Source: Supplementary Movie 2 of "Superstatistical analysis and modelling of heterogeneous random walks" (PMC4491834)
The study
The authors track single MDA-MB-231 human breast carcinoma cells as they migrate in a 3D collagen gel or on flat plastic (uncoated or fibronectin-coated), and develop a statistical method to describe each cell's path by a persistence and an activity that may change with time.

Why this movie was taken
It shows directly how cells behave inside the 3D gel, as a visual companion to the tracking data. The cells were mixed into collagen solution before it set; the gels in the study contain 2.4 mg/ml collagen, with an average pore radius of 1.3 µm. Imaging is integrated modulation contrast, a transmitted-light method: there is no fluorescent marker, and grey levels show optical relief, not the amount of any molecule. No drug or genetic treatment is mentioned. Single panel, 51 frames, with a clock in minutes at lower right running from 0 to 250 (about 5 min per frame). Scale bar 20 µm. The paper does not say whether the field was kept fixed or re-centred during this recording.

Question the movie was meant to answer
How do the shape and position of a tumour cell change over a few hours inside a collagen network?

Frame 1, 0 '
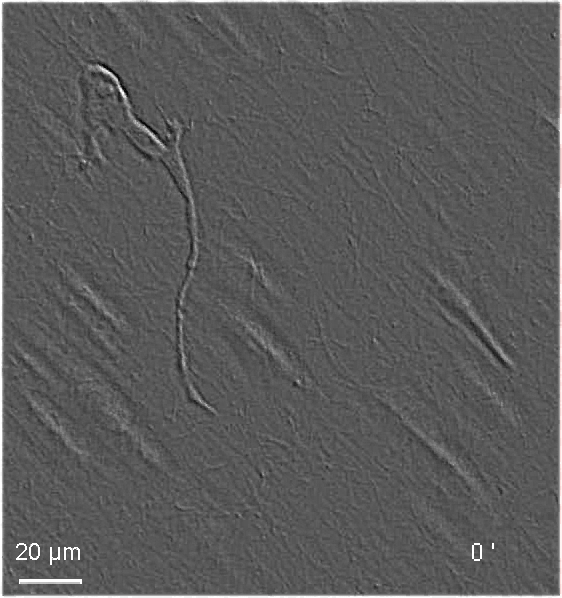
A breast carcinoma cell is embedded in a mesh of collagen I fibres whose pores, about 1.3 µm in mean radius, are far narrower than its body. MDA-MB-231 cells are known to move through such gels in a mesenchymal way: actin pushes thin protrusions between fibres, integrins grip the collagen, and myosin II pulls the body and its stiff nucleus forward, sometimes helped by matrix-cutting proteases. Because the nucleus, stiffer than the surrounding cytoskeleton in this cell line (PMC7272586), is the hardest part to squeeze through, protrusion and body movement can be out of step, and the movie asks how shape and position change together over about four hours.

At the start the cell is strongly polarised and stretched. Its thick body, which probably holds the nucleus, sends short, ragged processes into the gel on one side, and on the other tapers to a small fork, roughly 40 µm from the rear. From there a process only about 2 µm wide runs roughly 90 µm, more than twice the length of the body behind it. Its gentle bends suggest that it threads a path between fibres, and its pointed, slightly kinked tip probably holds collagen. One frame cannot tell whether this process is an exploring front or a tail left behind by an advancing body. The blurred streaks nearby are probably out-of-focus cells or fibre bundles.

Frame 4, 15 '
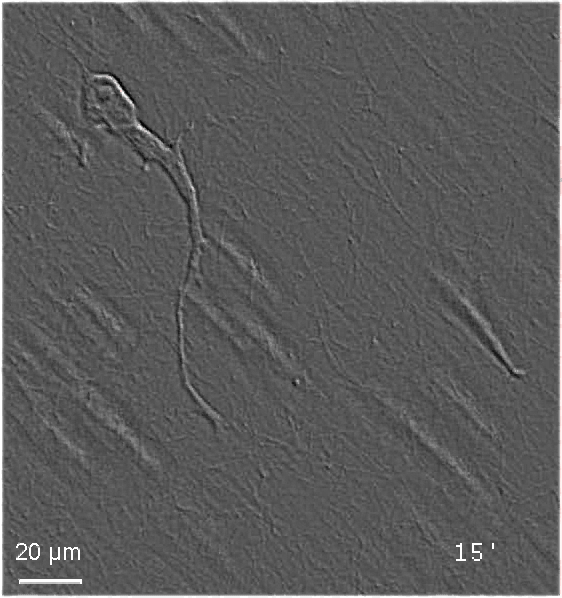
The cell is shifting its mass into the long process, which now looks like the leading side rather than a tail. The tip gains about 4–5 µm in 15 min. It puts out a short side branch at 5 min and has largely withdrawn it by 10 min, as if testing two paths and keeping one. Behind it, the thick, body-side part of the process widens and reaches ten or more micrometres further along, ending at a new small spur. Cytoplasm is probably being pushed or drawn forward by actomyosin contraction, with the anchored process serving as a track.

The opposite side behaves like a rear. Its ragged processes are still attached at 10 min, but by 15 min the body has closed into a compact outline and only a short remnant is left in the gel, apparently no longer joined to it. Adhesions have probably let go, or a piece of the process stayed stuck to collagen, while the cortex contracted. The body's rear edge moves only about 3 µm toward the process while nearby fibres barely shift, so this is real but slow movement, perhaps limited by the nucleus.

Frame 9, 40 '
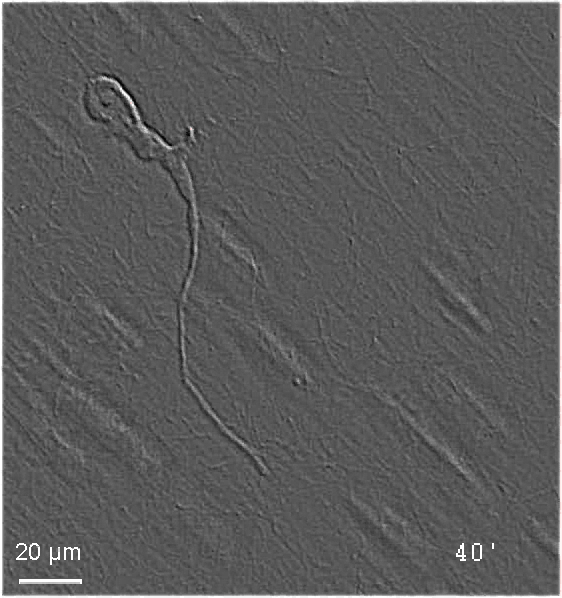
The cell is now extending its leading process much faster, while the body stays in place. The tip advances about 20 µm in 25 min, roughly 0.8 µm/min against 0.3 before. Bends in the older shaft keep their positions, so the process adds length at its tip rather than sliding forward as a whole, probably through actin polymerisation, with microtubules supporting the long shaft, as described in protrusions of other human cancer cells in 3D collagen (PMC5893312). The tip briefly turns aside at 35 min, then continues along its earlier course by 40 min, perhaps following an easier gap or fibre.

The rear edge has hardly moved, so the mass shift I described has not carried the body forward. The spur and the thickening that led out to it are gone by 20 min, leaving the shaft there as thin as before; the cytoplasm may have fed the growing process or drained back. A rounded, probably nuclear, outline remains at the rear. Near the neck, a short side protrusion grows by 20 min, shrinks, and another, about 8 µm long, stands there at 40 min, so the cell is still testing a second direction.

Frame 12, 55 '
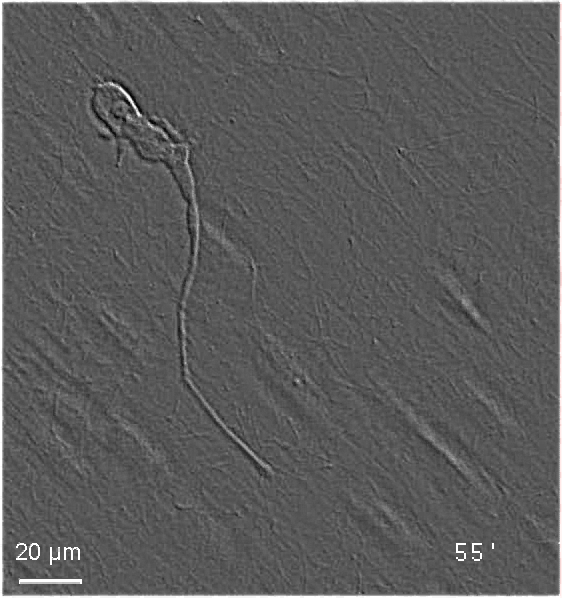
The cell has nearly stopped extending its leading process. The tip gains only about 2 µm in 15 min. The segment behind it becomes a little straighter by 45 min and then holds that shape, running to a sharp bend that stays in place. A mild actomyosin pull against collagen held at the tip could do this, with the bend caught on a fibre or adhesion. The change in bow is well under 1 µm, however, and the tip's return from its brief detour could also straighten the segment, so tension is only a possibility.

The body now creeps toward the process: its rear edge advances roughly 2–3 µm, and the probable nuclear outline moves slightly further, while the neck stays put. The middle of the body broadens, as expected if contents are pressed toward a neck too narrow for the nucleus. The side protrusion at the neck shrinks to a stub, so the cell abandons that direction. Meanwhile, thin new spikes, one about 8 µm long, grow from the flank near the rear, so protrusion is not confined to the front.

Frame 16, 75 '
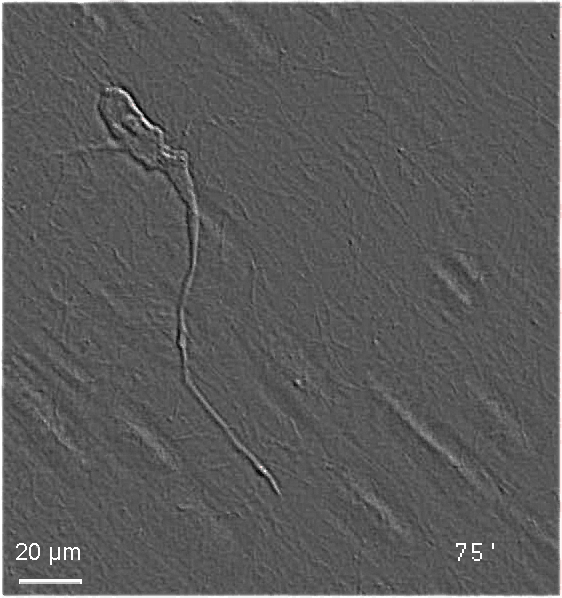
The cell has resumed its stop-and-go advance: the process tip gains about 7 µm, most of it in one burst between 60 and 65 min, then stalls. The sharp bend stays put, so this is again growth at the tip, and the earlier pause was a temporary hold. A small swelling now sits where the tip stood at 55 min, perhaps an adhesion site or cytoplasm arriving from behind.

The body still lags. Its rear edge advances only 2–3 µm, while the probable nuclear outline shifts further, perhaps 5 µm, toward the neck. This fits contraction pressing the nucleus forward, though pulling from the anchored front would look similar.

The cell also engages nearby collagen. A knot forms on the mid-shaft by 75 min, exactly where a fibre that was already there crosses the process, so it is perhaps a new adhesion or a small bulge of cytoplasm held up at the crossing. At the rear flank, the earlier spikes give way by 75 min to a thread about 20 µm long. Its outer half lies along a fibre visible in that place before, so probably a shorter protrusion of 10–15 µm has reached that fibre and gripped it.

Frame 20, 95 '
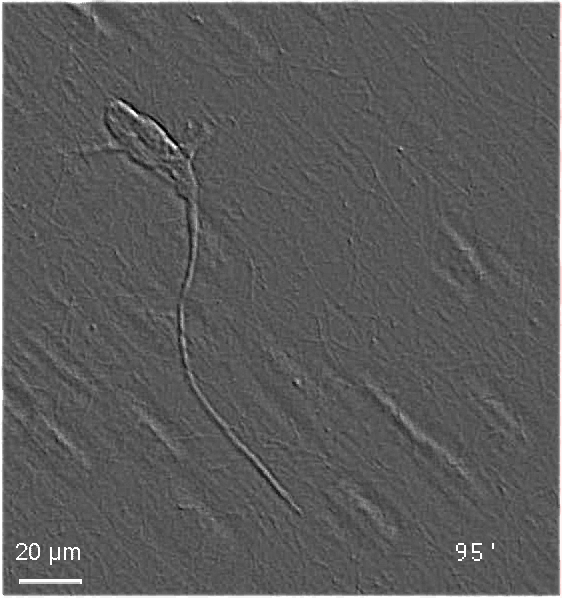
The cell finally brings its body forward, in the last 10 min of this interval. The rear edge stays still until 85 min, then advances about 4 µm by 95 min. Its knobbly outline becomes a smooth spindle that fills the former neck, so cell contents, perhaps with part of the nucleus, are entering the base of the process. Rear contraction could drive this, as could pull from the front; the gel's fibres may also have yielded or been cut.

The process tip creeps about 3 µm by 90 min, looks slightly splayed at 85 min, then surges about 6 µm as a single point. Rear and tip now advance together. From 85 min the sharp bend rounds off and its shaft cuts slightly inside the old corner, while the nearby knot fades. An adhesion or fibre holding the bend has probably let go under tension.

The rear-flank thread persists with its base nearly in place, so it was no passing spike and may tether the cell. Fine branches also grow from the flank near the neck.

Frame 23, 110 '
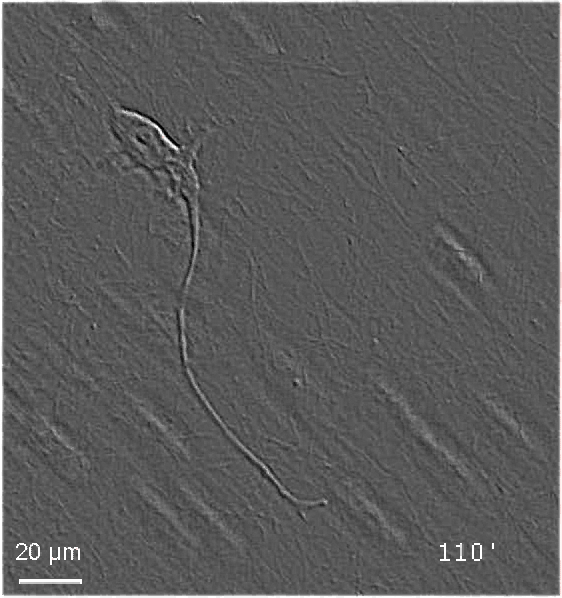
The cell is steering: its leading process forks and the new branch takes over as the front. The tip hardly advances by 100 min, when its end is already slightly two-pronged, and is plainly forked by 105 min. By 110 min the side branch is about 9–10 µm long and ends in a small knob, while the original tip remains as a spur of about 6 µm. Unlike the earlier tests of a second path, this one is favoured over the old course, perhaps because the tip met denser collagen or found a better-gripped fibre. Actin assembly has probably shifted to the new branch.

The body has almost paused again, its rear edge advancing only about 2–3 µm. The long rear-flank thread shortens and is gone by 105–110 min, so any tether there has probably let go. In its place, the whole flank turns ragged with short processes while the opposite edge stays smooth, so the smooth spindle was a passing state. The sharp outer bend keeps its rounded course, so whatever released it has not re-formed. A different, gentler bend nearer the body looks pinched at 110 min: a tight gap may squeeze the shaft there, or it may dip in depth.

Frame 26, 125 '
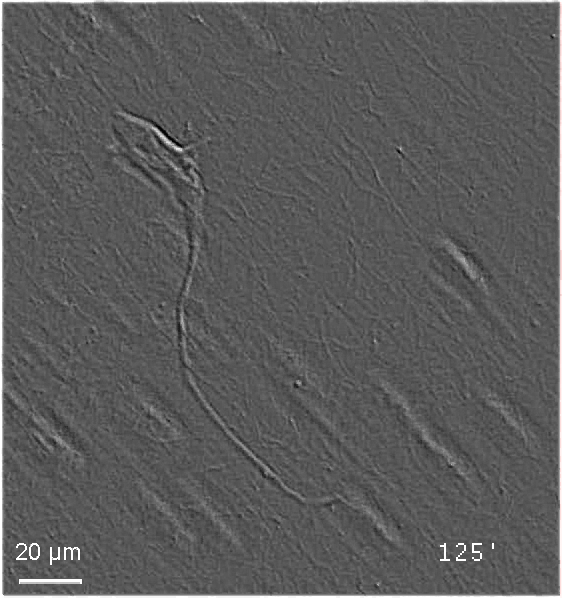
The cell commits to its new direction: the favoured branch lengthens and the old tip is withdrawn. The abandoned spur still stands at 115 min, about 7 µm long, is only a faint trace at 120 min and is gone by 125 min, leaving a smooth curve where the fork was. The cell therefore kept both tips for at least 10 min before giving one up. The new tip gains only about 5 µm in 15 min and ends in a small hook at 120 min. By 125 min it meets an out-of-focus streak, which could hide a longer extension.

The rear edge stays nearly fixed while the body reorganises. The flank's ragged processes give way to long ridges parallel to the body axis, perhaps actin-rich folds or cortex drawn taut, and the probable nuclear outline becomes hard to follow. The process base is broader for roughly 10 µm beyond the neck by 125 min, so cytoplasm is probably moving forward ahead of the rear. The mid-shaft pinch fills in by 120 min without that bend moving, so it was probably a local thinning or a change in depth.

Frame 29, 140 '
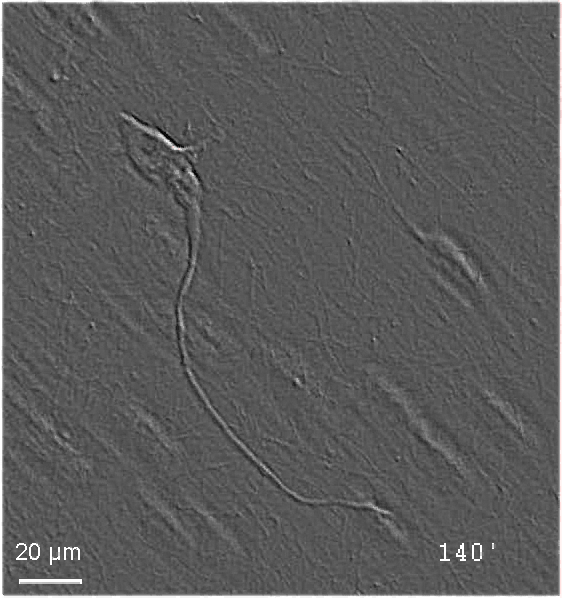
The cell resumes fast extension along the branch it chose, while its rear flank contracts. The process tip advances about 15–17 µm in 15 min, roughly 1 µm/min. It kinks toward the neighbouring out-of-focus streak at 135 min, then stands straighter with a small splayed end by 140 min. Actin-driven growth, followed by tension on an anchored tip, would explain this. The streak's near part fades as the process lengthens, so some of the gain may be an existing protrusion coming into focus.

At the body, the flank ridges and ragged edge draw in by about 5–6 µm between 130 and 140 min, leaving a compact, granular body that tapers smoothly into the process. Cortical contraction with loss of adhesions is likely, but the pointed rear corner moves only about 2 µm, so this is mainly reshaping rather than translocation. A short branched protrusion persists beside the neck, where the cell still explores a second direction.

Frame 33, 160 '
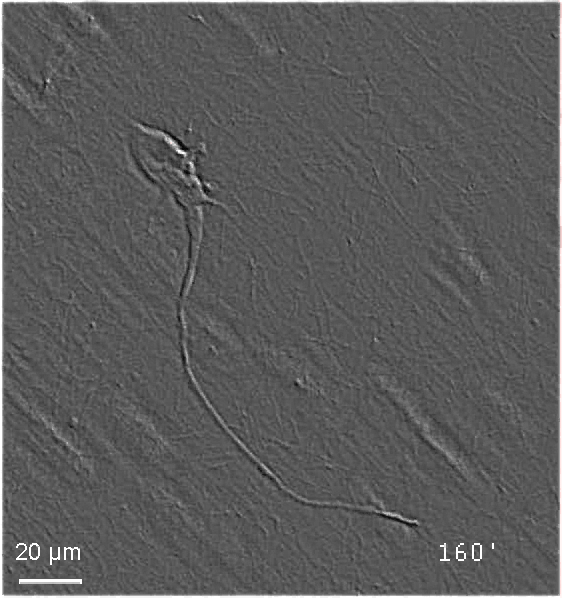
The cell now moves at both ends: its rear is drawn in while the process base fills and the tip keeps growing. The pointed rear corner moves roughly 5 µm toward the process over 20 min, most of it after 145 min, this time as part of the body's advance and not only reshaping, probably because rear adhesions let go under contraction. Beyond the neck, the process thickens as far as the mid-shaft bend and stays thin past it. Cytoplasm is probably pushed forward and slowed at a tight gap there, although the nucleus cannot be located.

The tip slows to about 3 µm in the first 10 min, then gains about 6 µm by 160 min. It grows straight past the fading streak, so the streak was probably a separate structure or a branch not taken.

At the neck, a blunt bulge at 145–150 min becomes a pointed protrusion about 10 µm long by 155 min, then thins. Small rounded knobs beside it at 160 min could be blebs, which would suggest raised internal pressure, or retracting spikes.

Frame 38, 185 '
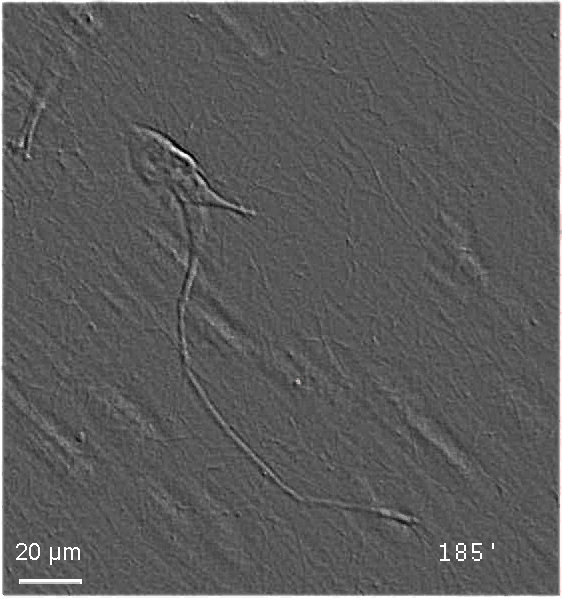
The cell is dividing its effort between two fronts: the long process stalls, while the protrusion at the neck becomes a serious rival. That protrusion changes from a thin thread to a broad cone by 170 min, holds its length, then gains about 7 µm between 180 and 185 min. Its wide base suggests it is now filled with cytoplasm, perhaps after adhesions strengthened along its collagen track.

The long process falls back 2–3 µm at its tip by 165 min and then holds. Its outer shaft keeps its bends and curves, so this front is paused but not withdrawn. Just beyond the neck the shaft looks fainter from about 175 min, yet its two edges stay about 5 µm apart, slightly wider than at 160 min. The cell has therefore not visibly emptied the old process to fill the rival; the fading is probably a change in depth.

The rear corner does not advance, so the forward movement has paused. One knobbly flank projection lengthens to about 12 µm by 170 min and is gone by 180 min, which argues against it having been a retracting spike or a simple bleb. Nearby, a process with a splayed tip, probably another cell's, advances into view.

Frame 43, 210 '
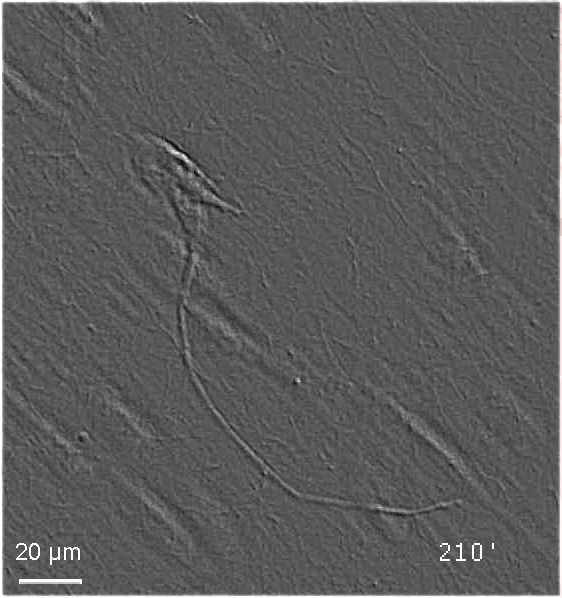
The cell has restarted its long process as a main front, and the rival protrusion at the neck at first keeps growing beside it and then loses ground. The process tip turns by roughly 35° and gains about 14–15 µm, half of it by 190 min as a thin extension and the rest in slower steps. The old swollen tip stays as a corner and slims, so its cytoplasm has probably fed the new growth. The rival protrusion lengthens at 200 min but loses several micrometres by 205 min, ending slightly shorter than it began. Both fronts can therefore advance in the same 10–15 min.

The process base continues to broaden into a funnel, from about 5 µm just beyond the neck to nearly 8 µm by 205–210 min, and the widening reaches further along the shaft. Body contents are probably being pressed into the old route. The rear corner advances only about 3 µm, trailing a faint thread that could be a retraction fibre; the body blurs after 200 min, so some movement in depth is possible.

The neighbouring splayed process vanishes by 190 min, through recoil or leaving focus.

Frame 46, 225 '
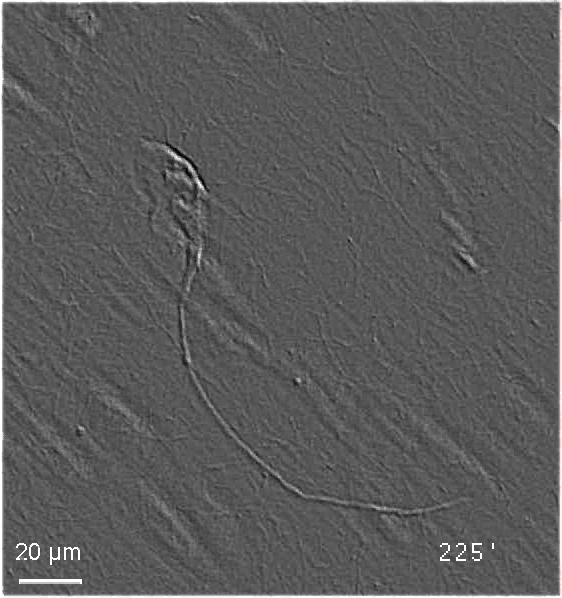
The cell settles the contest between its two fronts: it pulls in the rival protrusion and realigns its body with the long process. The rival shortens by roughly 13 µm and is reduced to a corner by 220 min, probably because its adhesions let go and actomyosin drew it back. As it retracts, a small knob appears on the process base at 215 min. By 220 min the base is a broad column, bounded by a smooth edge that runs from the old rival's root to a blunt shoulder. Some of the rival's cytoplasm has probably been redirected there, although the base narrows slightly by 225 min.

The process tip gains only about 4 µm and its outer shaft looks fainter, through thinning or a change in depth, so the winning front is hardly advancing. The rear corner moves a few micrometres at most, making this mainly reshaping. The opposite flank still explores: a hooked process roughly 10 µm long stands out at 220 min and is gone by 225 min, while fine spikes appear along the rear edge.

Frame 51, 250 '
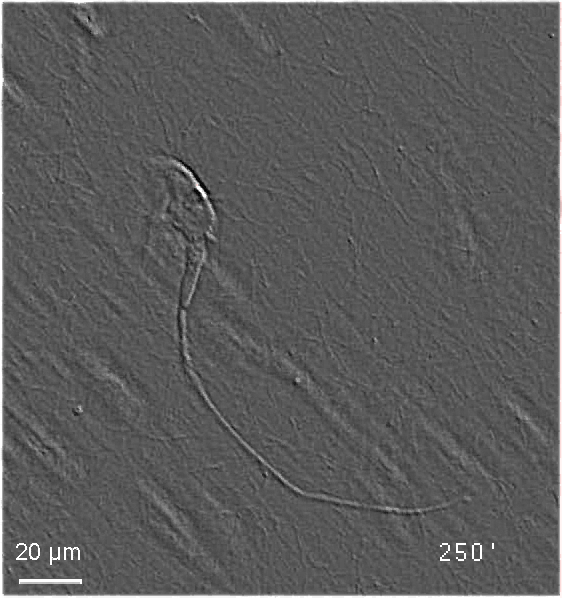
The cell brings its body forward while its leading tip stands still. The rear corner holds until about 235 min, then advances roughly 5–6 µm, mostly in the last 10 min. A rounded, granular mass, perhaps including the nucleus, comes to fill the body close to the neck. Actomyosin pulling against the anchored process, or squeezing from the rear, could do this.

The shoulder left by the lost rival sprouts a thin spike at 235 min, which shortens and is absorbed into a smooth, bulging edge by 245 min. On the opposite flank, a knobbed process draws in by 250 min.

The process base swells but narrows abruptly at the same spot at 235, 245 and 250 min, as expected if cytoplasm meets a tight pore or crossing fibre there. The process is now nearly 150 µm long, against 90 at the start, so over four hours this cell has explored much farther than its body has travelled, and its stop-and-go phases fit a motility that varies with time.

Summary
The breast carcinoma cell moved by growing a long, thin leading process through the collagen and bringing its thick body after it, slowly and in steps. Probably actin assembly drove the tip, and adhesion with actomyosin contraction moved the body; neither was labelled. The process was about 90 µm long at the start. Its tip grew in bursts, notably at 15–40, 60–65 and 130–140 min, with pauses between. By 105 min the tip had forked, and by 120 min the new branch had replaced the old tip. The cell turned again and gained about 14–15 µm by 210 min. A second front at the neck broadened from 165 min, reached its peak at about 200 min and was withdrawn by 220 min. The body crept through much of the movie, with faster steps at 85–95, 145–160 and 240–250 min that together make up less than half of its advance, and it filled what had been the process base. By the end the process was about 150 µm long, so tip growth had outpaced the body.

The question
The cell stayed elongated while its tip advanced roughly 90 µm along its path and its rear only about 35 µm (compare 0, 55, 125, 185 and 250 min). The body changed from ragged to compact, ridged and finally rounded, and side protrusions came and went (the broad one at the neck is longest, about 18 µm, at 200 min). Small landmarks in the gel stay in place within a fraction of a micrometre, so the field was fixed and this movement is real. The movie answers the question clearly for this one cell in the imaged plane. It answers it only partly for tumour cells in general, and it does not reveal forces, nucleus position or collagen cutting.

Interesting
First, the process keeps its course in the gel: its mid-shaft bend stays within about 1 µm from 0 to 250 min and its sharper outer bend cuts only 2–3 µm inward, while the body advances into the same route without yet reaching these bends. The process may set the body's path. I am confident of the shared route, less of the cause; laser-cutting the process and seeing whether the body stops or turns would test it.

Second, the mid-shaft bend looks pinched at 110 min, and the swollen base ends there at 235–250 min. A tight pore may gate the advance. Confidence is moderate, since depth could mimic pinching; label nucleus and collagen, and vary pore size or inhibit proteases.

Third, the long process is stalled while the neck front grows at 180–185 min, and the neck front is lost after the long one restarts. The fronts may compete for actin, membrane or cytoplasm. But both grew between 185 and 200 min, and the base of the long process widened throughout instead of emptying, so any competition is loose. Confidence is low, from one episode; imaging actin and membrane in many cells, with local Rac activation at one front, would test it.

